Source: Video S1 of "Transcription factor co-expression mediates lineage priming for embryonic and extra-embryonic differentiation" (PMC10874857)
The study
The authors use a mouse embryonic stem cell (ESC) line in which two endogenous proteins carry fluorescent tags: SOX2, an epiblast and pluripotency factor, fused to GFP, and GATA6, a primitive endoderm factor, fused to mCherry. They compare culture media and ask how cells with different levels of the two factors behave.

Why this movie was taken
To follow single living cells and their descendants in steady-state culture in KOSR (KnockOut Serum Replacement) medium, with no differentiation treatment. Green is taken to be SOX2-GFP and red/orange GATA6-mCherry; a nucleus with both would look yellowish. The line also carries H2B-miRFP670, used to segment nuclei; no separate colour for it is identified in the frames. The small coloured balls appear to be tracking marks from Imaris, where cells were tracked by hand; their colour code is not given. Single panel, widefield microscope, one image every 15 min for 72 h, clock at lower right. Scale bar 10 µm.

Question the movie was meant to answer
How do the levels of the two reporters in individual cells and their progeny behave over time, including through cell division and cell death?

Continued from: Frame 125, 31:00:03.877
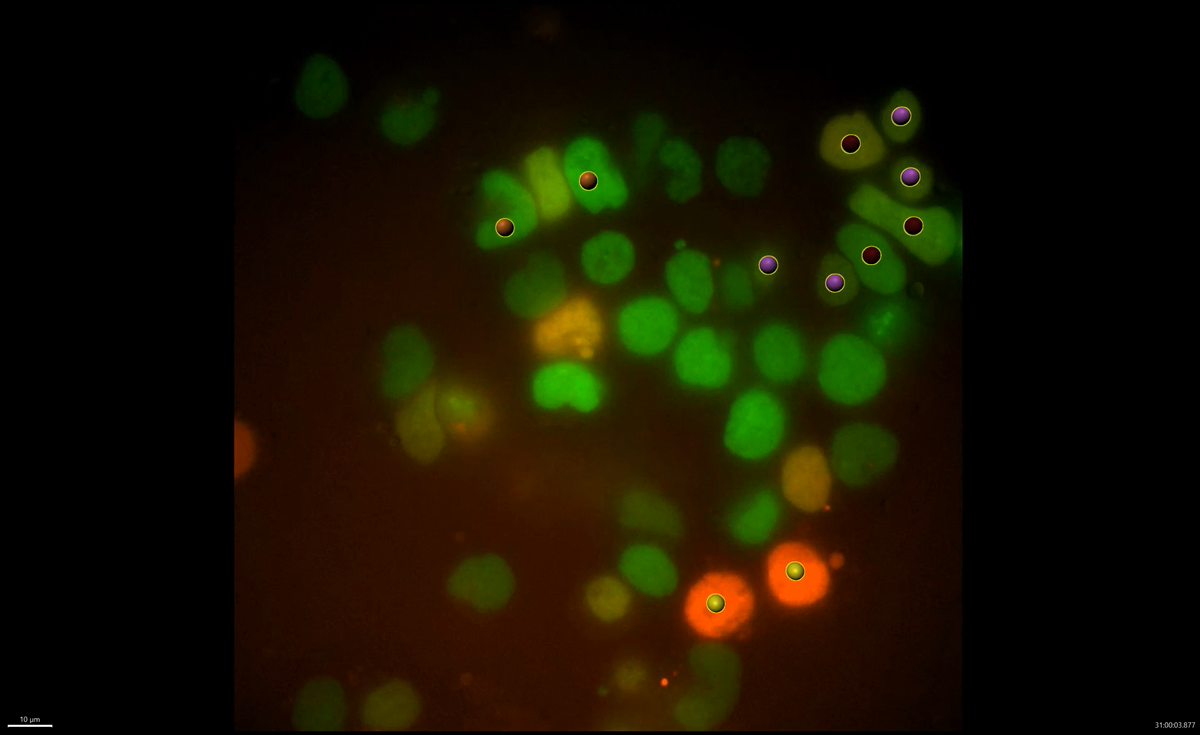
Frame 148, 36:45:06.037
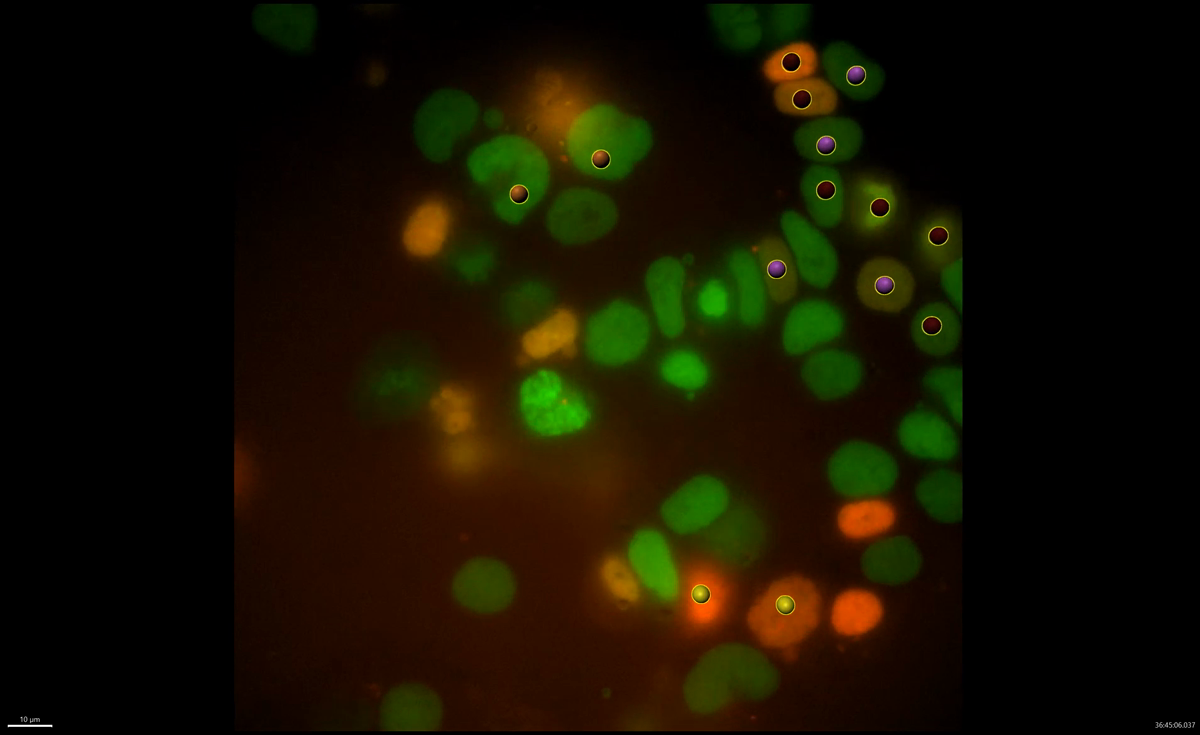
The culture repeats its earlier pattern: cells drift toward GATA6 before division, then sisters share the state. The untracked mixed cell gained GATA6, entered mitosis near 34:00 and by 34:30 had two GATA6-high, SOX2-poor daughters. A lumpy mixed cell beside the bright central nucleus did the same: SOX2-bright chromosomes lay in a GATA6 haze at 32:30, and by about 36:15 one GATA6-rich daughter stays there, with small blebs, while another moves outward.

The three tracked descendants of the original sisters have all divided, and their families diverge. The upper mixed cell's two daughters become GATA6-dominated by 36:45, another pair stays SOX2-dominated, and the last pair is mixed, SOX2 still evident. Relatives separated by two divisions can therefore differ, while sisters largely agree. The dim daughters at 31:00 have recovered signal: one pair is SOX2-dominated, the other mixed.

Some mixed cells do not complete this course. One, rounded like a mitotic cell at 31:00, broke at 31:15 into a blebbed body that shrank to a blob, so it very probably died. Another, which gained GATA6 between the crescent cell's daughters, condensed by 33:30 and has been a rounded, unresolved haze since 34:30.

Several SOX2-high cells divided near 33:00 into SOX2-positive daughters; one stayed in mitosis from 32:30 to about 35:00. One of the tracked GATA6-high sisters has dimmed as its nucleus enlarged, and the other is now a rounded haze.

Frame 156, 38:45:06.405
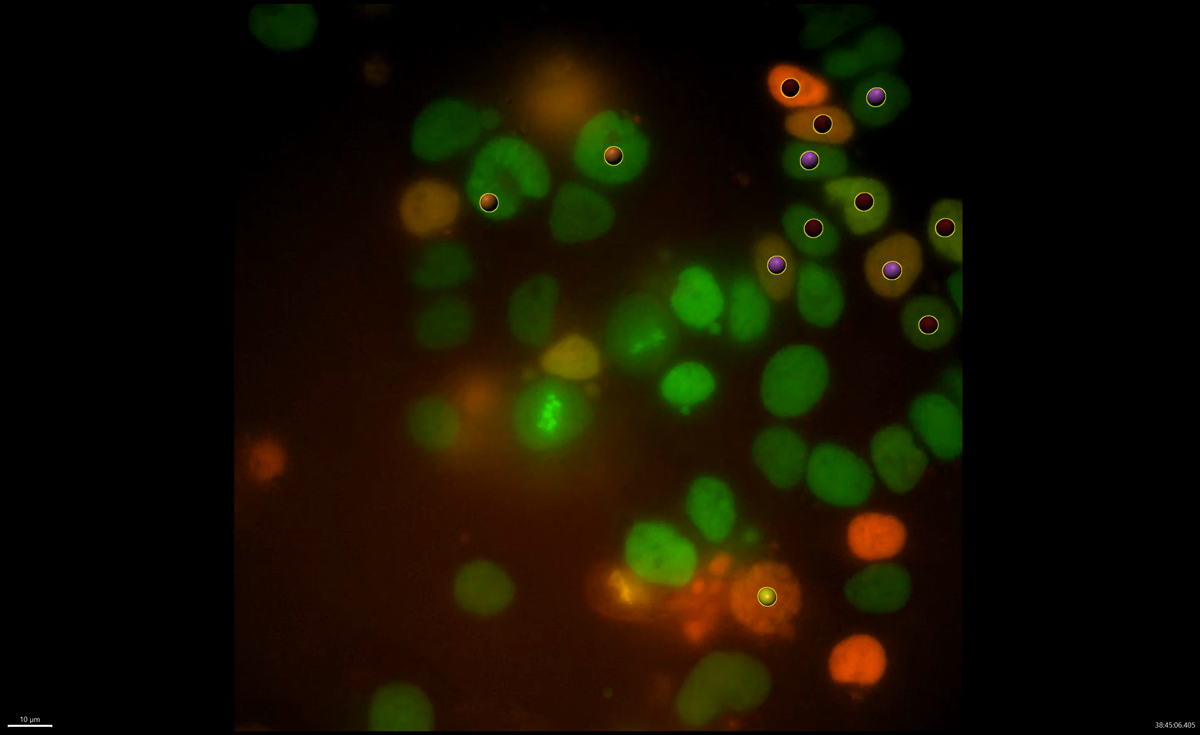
One of the two tracked GATA6-high sisters has very probably died, so this lineage is losing a GATA6-high cell by death rather than by reversion to SOX2. It had been a rounded GATA6 haze for about two hours, then between 38:30 and 38:45 broke into scattered GATA6-bright pieces and lost its tracking mark. Such rapid fragmentation suggests apoptosis, perhaps after a failed mitosis; the cause is untested. Its sister survives, but its pitted, irregular nucleus suggests stress or early death. The untracked GATA6-high pair remains intact, so high GATA6 alone is not lethal over this period.

SOX2-high cells keep cycling. The large central cell passed from condensed threads through scattered rods at 38:00 to a SOX2-decorated plate by 38:15, and its neighbour followed, condensing by 37:45. The mixed cell beside the fragments shows a bright bar within a haze, suggesting metaphase, although pyknosis is possible.

The blebbed mixed daughter near the large cell has smoothed out, although its small satellite bodies persist, so it is not obviously dying. The mixed cell above the crescent cell's daughters is still a rounded haze, more than four hours after it condensed, far longer than the divisions seen so far.

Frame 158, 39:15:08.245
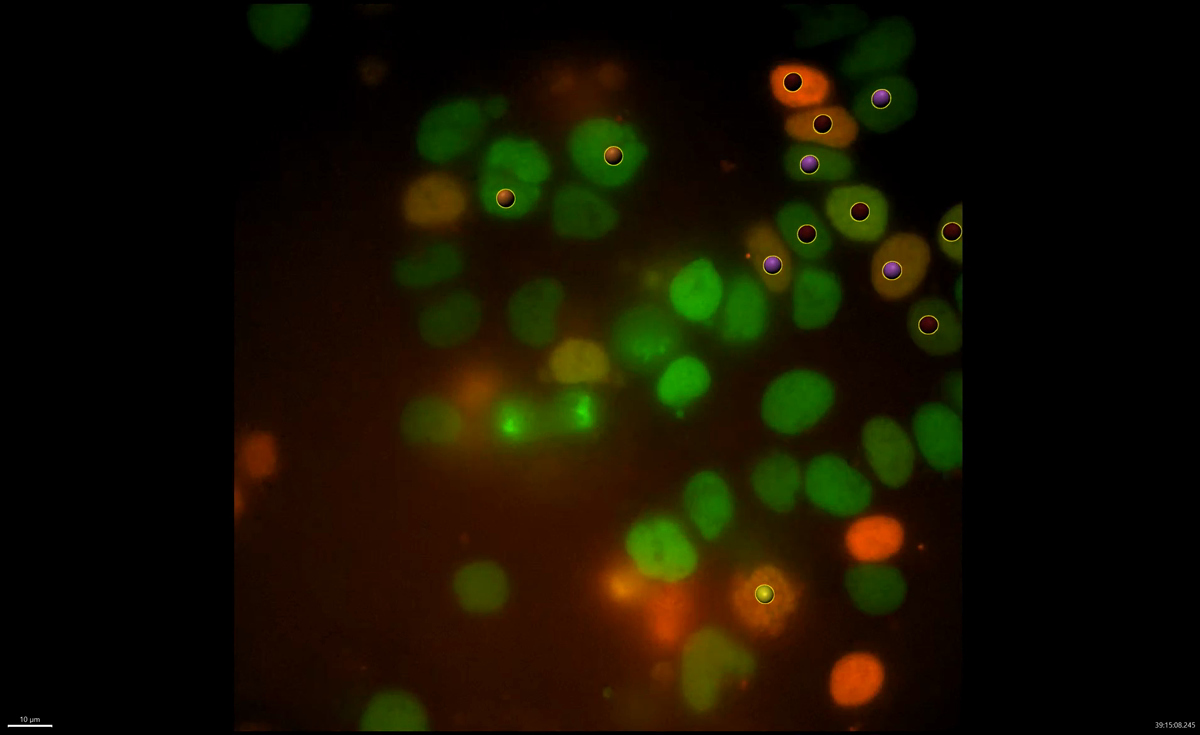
The large central SOX2-high cell has completed chromosome segregation. Its SOX2-decorated chromosomes held a narrow metaphase plate until 39:00 and were in two well-separated, SOX2-bright masses by 39:15, with a faint haze between them, fitting late anaphase or telophase. Both sets carry SOX2, so each daughter should start with the factor already on its chromatin. The neighbour has not visibly followed: its plate has blurred into haze with a few bright specks, probably through tilt or defocus.

The dead GATA6-high cell's fragments have collapsed into an out-of-focus smear, supporting death. Its tracked sister is increasingly granular and rounded and has lost GATA6 signal; it may be condensing to enter mitosis or deteriorating. A brief mCherry rise at 39:00 also filled empty areas and is background, so it does not count as GATA6 gain. The untracked GATA6-high pair remains smooth and bright. The mixed cell beside the debris has lost its bar and become a blurred lump without daughters, which weakens the metaphase reading.

Above the crescent cell's daughters, the cell that had been a rounded haze for about five hours abruptly lost its SOX2 between 39:00 and 39:15, leaving faint mCherry-only bodies. Lysis or apoptosis fits this better than division, because daughters elsewhere keep nuclei and form clear outlines.

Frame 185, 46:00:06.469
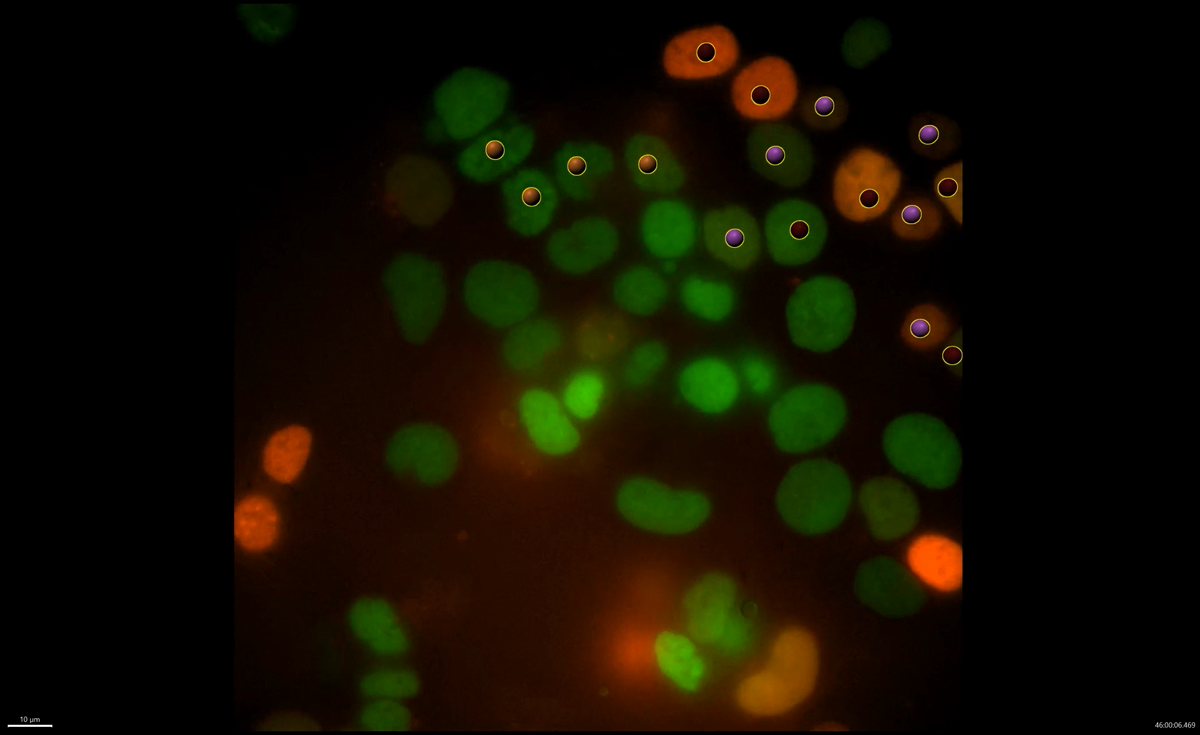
Mixed cells are proving bidirectional, while SOX2-high lineages keep renewing themselves. A tracked, initially SOX2-rich mixed cell turned GATA6-dominated between about 42:30 and 46:00, and a tracked cell at the field edge did likewise. The bent, untracked mixed nucleus near the debris also gained GATA6. None visibly divided and the mCherry background ends lower, favouring real accumulation. The upper sister pair converged on high GATA6 as the initially mixed sister caught up. Conversely, another tracked mixed cell drifted toward SOX2, so its state was reversible.

The crescent cell's daughters divided by 43:45 and 44:15, about 24 h after their mother, and all four products are SOX2-positive. Two other tracked cells divided between 45:00 and 46:00, after roughly 15 h; their daughters are small and dim, and one pair is GATA6-dominated. The large central cell's two daughters remain among the brightest SOX2 nuclei.

The GATA6-high sister rounded up with bar-like condensed material at 39:45, collapsed into a shrinking haze and lost its mark by 41:15, so it very probably died during or just after attempted mitosis. The mixed cell beside it never resolved into daughters, and the mCherry-only bodies above the crescent family stayed as debris, supporting death there too. One GATA6-high cell of the untracked pair persists; the other left the field.

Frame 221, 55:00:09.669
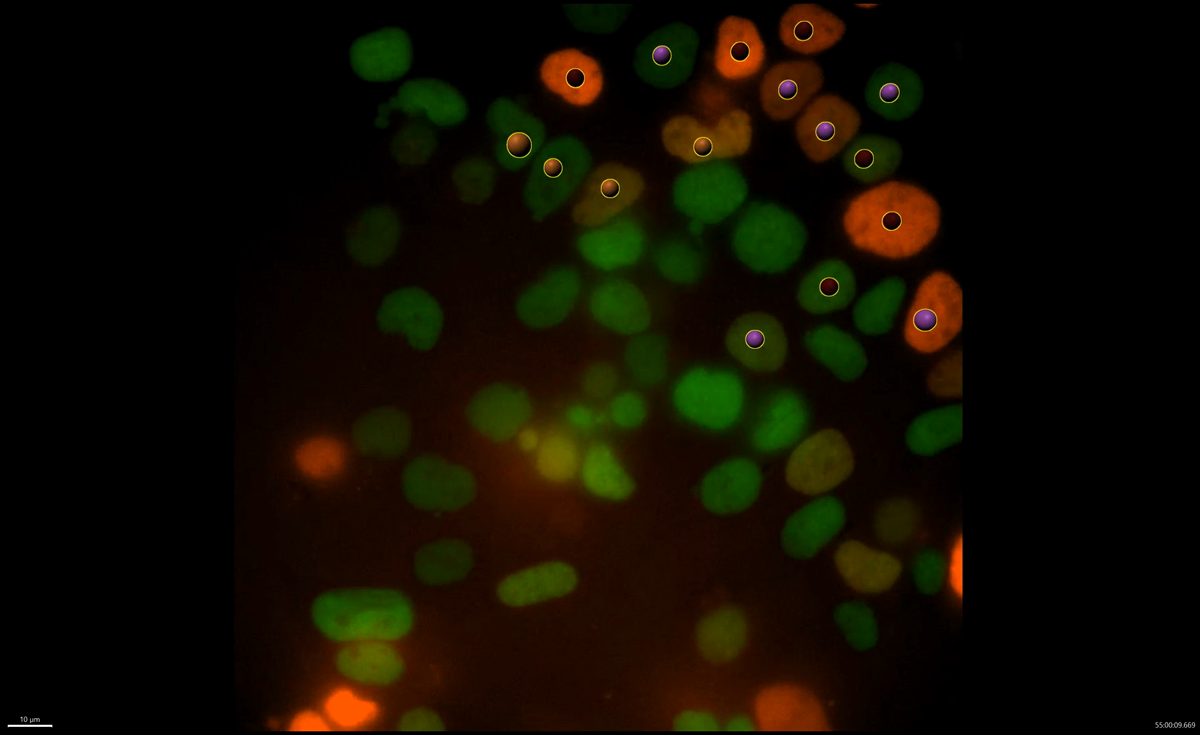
Long-stable SOX2 states are now giving way to GATA6 in some branches. The crescent cell's lineage had stayed SOX2-high for two generations, but from about 50:30 two adjacent granddaughters, sisters by their marks, became mixed without visible division. The other two kept SOX2, so the self-renewing state was not fixed.

Sisters can also separate within hours. Two tracked mixed cells divided by 47:30: one pair stayed SOX2-dominated, but in the other, one daughter became GATA6-dominated by 55:00 while its sister remained mixed. They started out similar and drifted gradually, so later changes in synthesis or degradation fit better than unequal partitioning.

GATA6-high cells remain proliferative: the two converged sisters both divided between 47:30 and 49:00, giving four GATA6-high daughters, and an untracked GATA6-high cell at the field edge showed bright chromosomes in a GATA6 haze at 49:00 and two GATA6-high daughters by 50:00. The large mixed cell nearby has meanwhile strengthened GATA6 and lost SOX2 without dividing.

The two bright SOX2 nuclei born at 39:15 are failing. From about 49:00 they became lobed and shed small bodies; both lost much of their SOX2 signal, and one gained a strong mCherry signal. Early death is likely, though fate change cannot be excluded. Other SOX2-high cells divided normally, including a long, bent one at about 53:30, and an untracked one became mixed before giving two mixed daughters.

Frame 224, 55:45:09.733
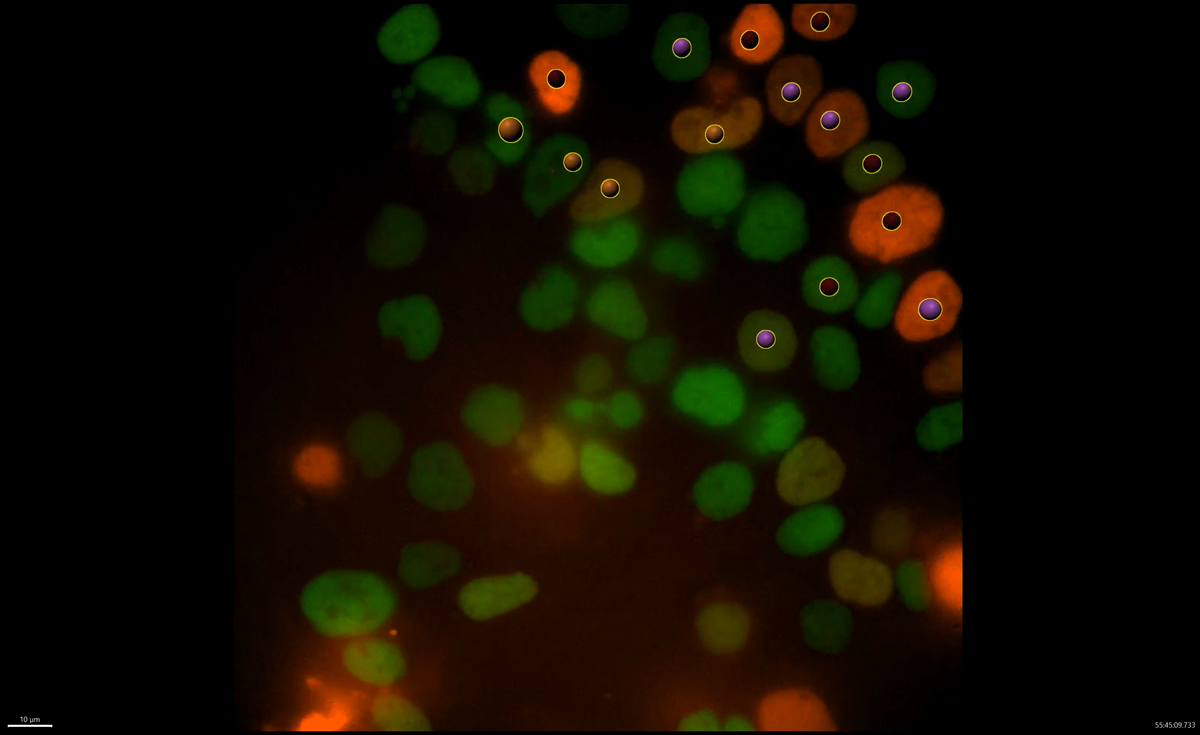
The GATA6-high cells at the field edge are probably dying. They are the pair born from the mitosis at about 49:00, so they survived division by some five to six hours. Their compact, GATA6-bright bodies were intact at 55:15, but by 55:30 had become irregular pieces and streaks with scattered specks, still spreading at 55:45. Such abrupt break-up suggests apoptosis or lysis; normal division would be expected to give two coherent masses. They are untracked and partly outside the field, so whether both died is uncertain, and one case does not show that GATA6 causes death.

The tracked families hold their states: the crescent cell's lineage still contains two mixed and two SOX2-dominated cells, and the large GATA6-high cell stays SOX2-poor. In 45 minutes, little change is expected if shifts require new protein to accumulate and old protein to be lost, consistent with the hours-long transitions seen earlier.

The two-lobed mixed nucleus smooths into a bean shape without dividing, so its lobes reflected deformation. A blurred SOX2-positive cell below the bright central nucleus shows brighter patches, possibly mitotic chromatin, but defocus leaves this open.

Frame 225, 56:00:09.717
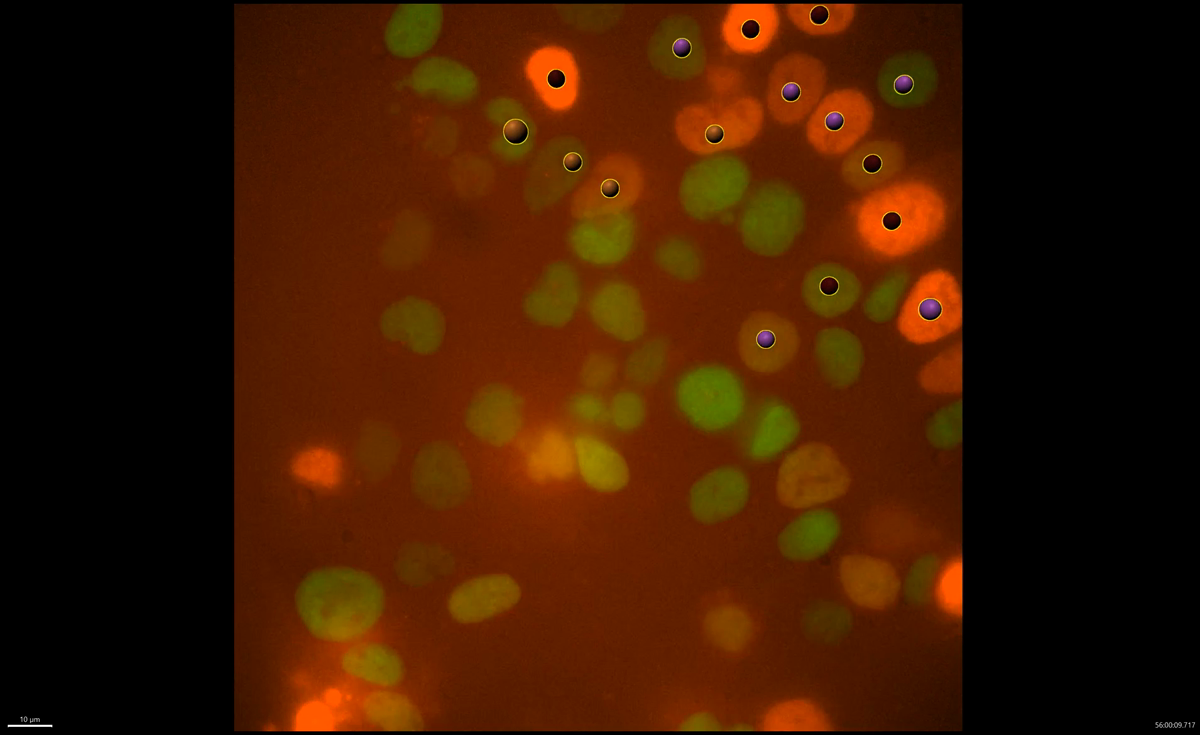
The cells have very probably kept their SOX2/GATA6 states: the mCherry-channel rise fills cell-free areas as well as nuclei, repeating the 3:45 artefact, so the mixed look of SOX2-high cells is not GATA6 synthesis. The simultaneous weakening of SOX2-GFP in many nuclei is likewise a poor sign of SOX2 loss. Relative differences survive: the large tracked GATA6-high cell still far exceeds its neighbours, and the crescent cell's descendants keep their order.

At the lower-left edge, the GATA6-bright streaks have become a clump with small rounded bodies beside it. This supports death, and apoptotic bodies would fit, although the cells remain partly outside the field.

The tracked bean-shaped mixed nucleus is notched again without separating, consistent with reversible deformation. The SOX2-positive cell below the bright central nucleus now shows an angular, sharper outline with a brighter side but no separated chromosome masses, so the suspected mitosis gains no support.

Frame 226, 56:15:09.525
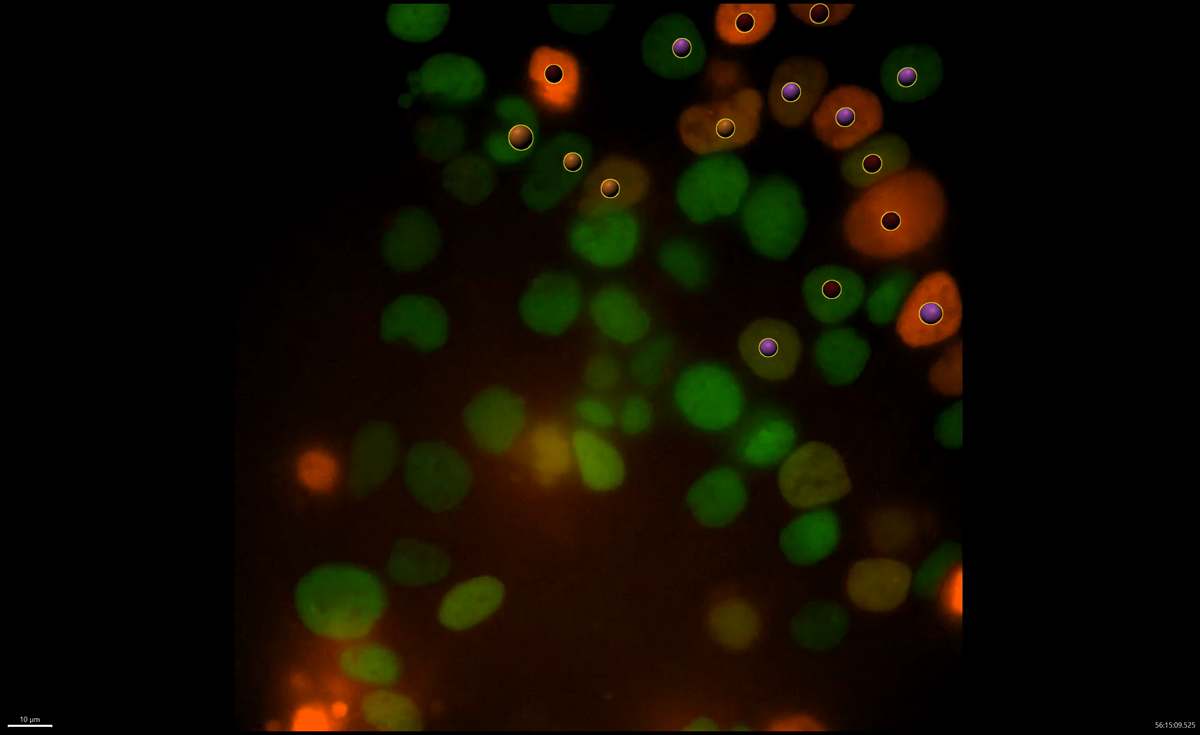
The cells kept their SOX2/GATA6 states. The mCherry-channel haze has collapsed in cells and empty medium together, and SOX2-dominated nuclei look SOX2-dominated again, confirming the 56:00 rise and SOX2 dimming as artefacts. Known mixed cells, including two of the crescent cell's descendants, remain intermediate, so their GATA6 is probably real.

The large tracked GATA6-high cell may be entering mitosis: its mottled nucleus has become a broader, smoother, dimmer GATA6 body, as expected if envelope breakdown releases GATA6 into the cytoplasm. Lost background and defocus could contribute, and no chromosomes are resolved. The SOX2-positive cell below the bright central nucleus again shows a brighter centre within a haze, partly reviving the suspected mitosis.

At the lower-left edge, rounded GATA6-bright bodies persist around the clump without re-forming nuclei, consistent with apoptotic remains. The isolated GATA6-bright body above them has become rounder and smaller, from either rounding or shrinkage. The tracked bean-shaped nucleus stays notched but undivided.

